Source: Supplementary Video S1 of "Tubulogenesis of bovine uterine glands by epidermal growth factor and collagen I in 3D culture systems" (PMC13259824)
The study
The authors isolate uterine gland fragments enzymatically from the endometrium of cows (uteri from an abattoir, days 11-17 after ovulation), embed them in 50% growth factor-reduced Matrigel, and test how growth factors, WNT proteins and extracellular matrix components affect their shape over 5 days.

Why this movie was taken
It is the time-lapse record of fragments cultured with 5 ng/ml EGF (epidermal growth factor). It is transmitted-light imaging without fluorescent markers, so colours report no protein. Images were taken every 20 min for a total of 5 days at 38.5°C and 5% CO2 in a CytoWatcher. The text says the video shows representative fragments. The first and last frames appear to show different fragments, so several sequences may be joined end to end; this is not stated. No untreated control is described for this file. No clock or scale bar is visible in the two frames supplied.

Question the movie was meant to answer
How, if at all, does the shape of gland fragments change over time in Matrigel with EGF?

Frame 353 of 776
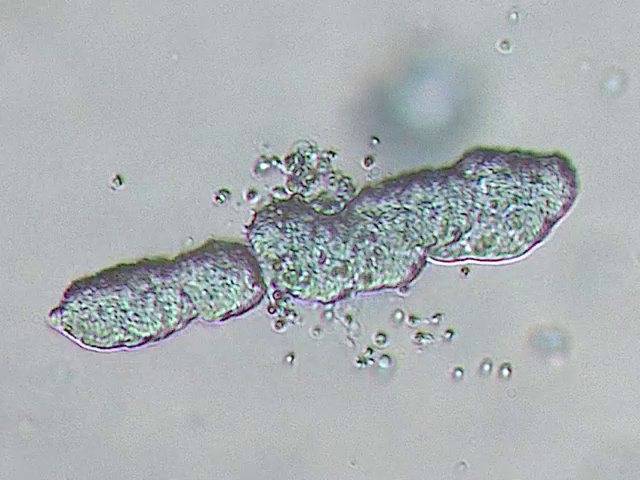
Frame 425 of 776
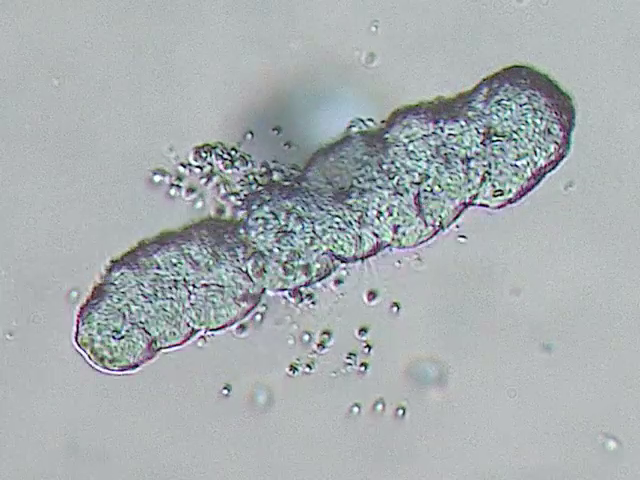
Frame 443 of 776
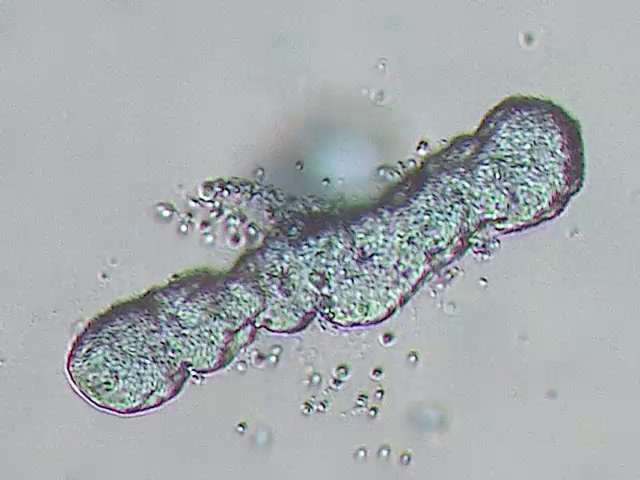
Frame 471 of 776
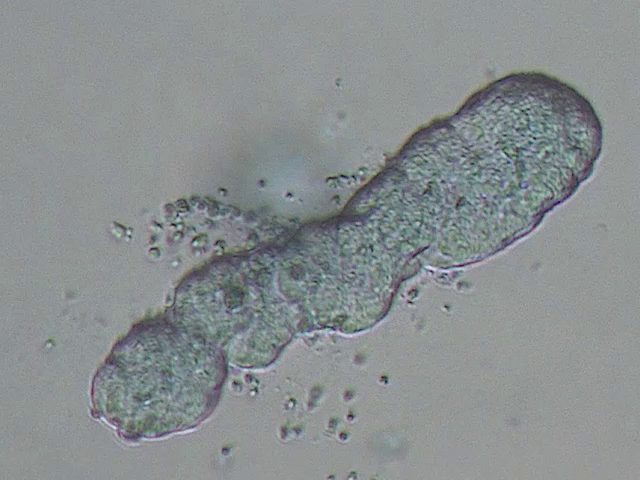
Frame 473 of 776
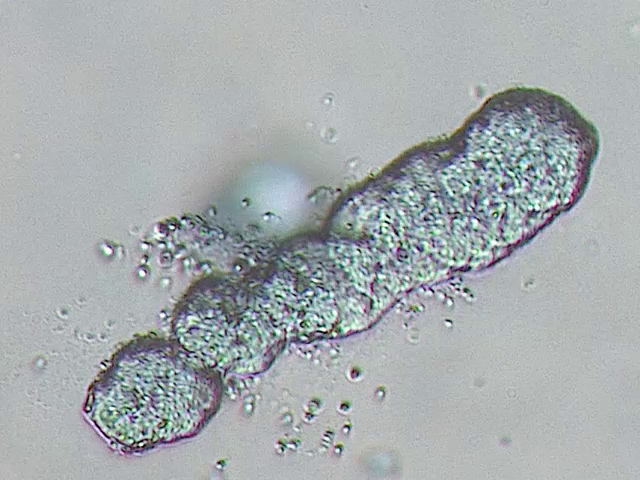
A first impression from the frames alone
A multicellular uterine gland fragment translocates as one body through Matrigel. Frames: between 353 and 425 the rear end and the deep cleft shift in the same direction by roughly similar distances. The debris clump touching the flank and the free cells hold their gel positions. After a pause, travel resumes in the same direction (443-471, 517-615). Because a tissue landmark (the cleft) moves along with the end, this looks like true sliding past the gel, not just extension at one end with retraction at the other. Established: isolated epithelium in Matrigel commonly closes into cysts, buds, or advances at branch tips. Inference: supracellular front-rear polarity with traction in front and contraction behind. The background anticipates shape change, not locomotion.

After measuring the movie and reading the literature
A cultured cow uterine gland crept through gel
In the one gland fragment filmed, a rod of cow uterine tissue grew longer while its leading and trailing ends both moved the same way through the gel, shifting by more than half its starting length in about two days before it stopped; whether all of its cells moved along could not be shown.

The first reader saw a uterine gland rod slide as one body through Matrigel. In the one fragment filmed, the rod did change place, but two of the reader's arguments fail and the sliding of all its cells is not proven.

What went against it comes first. The nearby gel was not still in the first bout: cells near the flank moved about 50-80 px with the gland. The cleft sits in a debris collar that moves with it, and my tracking of it failed, so it is no independent landmark. Cell texture changes within 20 minutes. Pooled interior motion pointed forward in all 12 zone tests during advance, but was clearly above zero in only 5 of 12 and in none of 4 at the front; in 549-577 the rear interior lagged behind the rear edge. That stretch may be a rear lobe emptying forward.

What supports it: after correcting the re-framing jumps, both ends moved the same way in 353-413 (rear 121, front 115 px) at nearly constant length, while distant cells moved 6 px. The rear then waited as the front extended (413-443), both advanced (443-473), and both nearly paused. In 517-615 the rear moved another 130-150 px past gel cells that shifted by at most about 20 px. The front was out of view for much of this but was at least 170 px further on at frame 621. So both ends were seen advancing in 2 of 3 bouts. Over about 43 hours the rear moved about 320 px, roughly 60% of the starting length, and the front about 415 px: the rod both shifted and grew. Advance stopped near 621-641, after which the body bent and the lower lobe extended again.

The best explanation is collective migration added to growth. Gel flow and rear emptying contribute. Front traction, rear contraction and dependence on EGF are untested: there is no force or myosin image and no untreated movie. The paper's ROCK inhibitor left length unchanged in Matrigel alone.

I opened all six figures, the video legend and the supplement text. The passages read describe folding, elongation and branching, not displacement. The nearest paper I opened reports about one in ten chicken gut organoids moving through Matrigel at 10-20 um/h, often elongated. What is left as new is a bovine uterine rod doing something similar late in culture, once. Nuclear labels and gel beads in many fragments, with and without EGF, would decide.

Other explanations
1) Stage drift or re-framing: excluded as main cause; ends move between jumps against a spot that shifts mainly at jumps. 2) Gel flow carrying the gland: contributes in 353-411 (near cells +48 to +80 px against about +115-120 for the ends), but does not explain 517-615 (gel -20 to +16, rear about +130-150); about 10% as main cause. 3) Treadmilling, with the front growing and the rear lobe emptying or regressing: about 35% for 517-615, supported by the slow rear interior in 549-577, weakened by rear interior 3.1 px/step (0.7-5.3) in 517-549; about 15% for 353-411. 4) Unfolding or recoil after the compact stage (about 255-353): may add to the first bout, unlikely for bouts a day later. 5) Tilt out of plane: would bring ends together rather than shift both the same way; cannot be excluded after 641, when the body bends and defocuses.

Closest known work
PMC6514079 (opened; Pierzchalska 2018, chicken embryo intestinal organoids). Same: epithelial fragments in Matrigel with EGF-containing medium, 30-min time-lapse; about one in ten organoids moves through the matrix at 10-20 um/h (144-458 um in 24 h), the movers often elongated and rapidly reshaping; ROCK inhibition did not fully abolish migration. Differs: chicken gut with a few myofibroblasts, mostly spheres, movement mainly early. Left as new: tissue and species (adult bovine uterine gland), a long rod, late culture days, and bouts with a dragged then passed gel, all from one fragment. PMC10300433 (abstract only): embryonic mammary tips advance by migration with lagging cells left to the duct. PMC11717197 (abstract only): MCF10A clusters migrate on aligned fibres. Searches on endometrium showed no report of gland migration among the listed titles.

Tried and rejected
Background masked correlation for registration: failed at jumps (r about 0.1). Single interior patches: texture renews within 20 min. Cleft and neck templates, and the lone left cell: lost; eye readings used and marked. Width kymograph: contaminated by debris. Stronger mask opening changed ends by only a few px up to 473, but still includes debris at the rear in 615 and 621, so those rear values vary by about 20 px. An earlier hand value of 837 px for the front at 621 was a bounding corner, replaced by 815. Rear after 641: unreliable on this axis. Speed: no scale bar; if the starting rod (about 77 px wide) is about 55 um like those in Fig. 2B, the rear averaged about 5 um/h, a rough inference. One script failed on syntax.

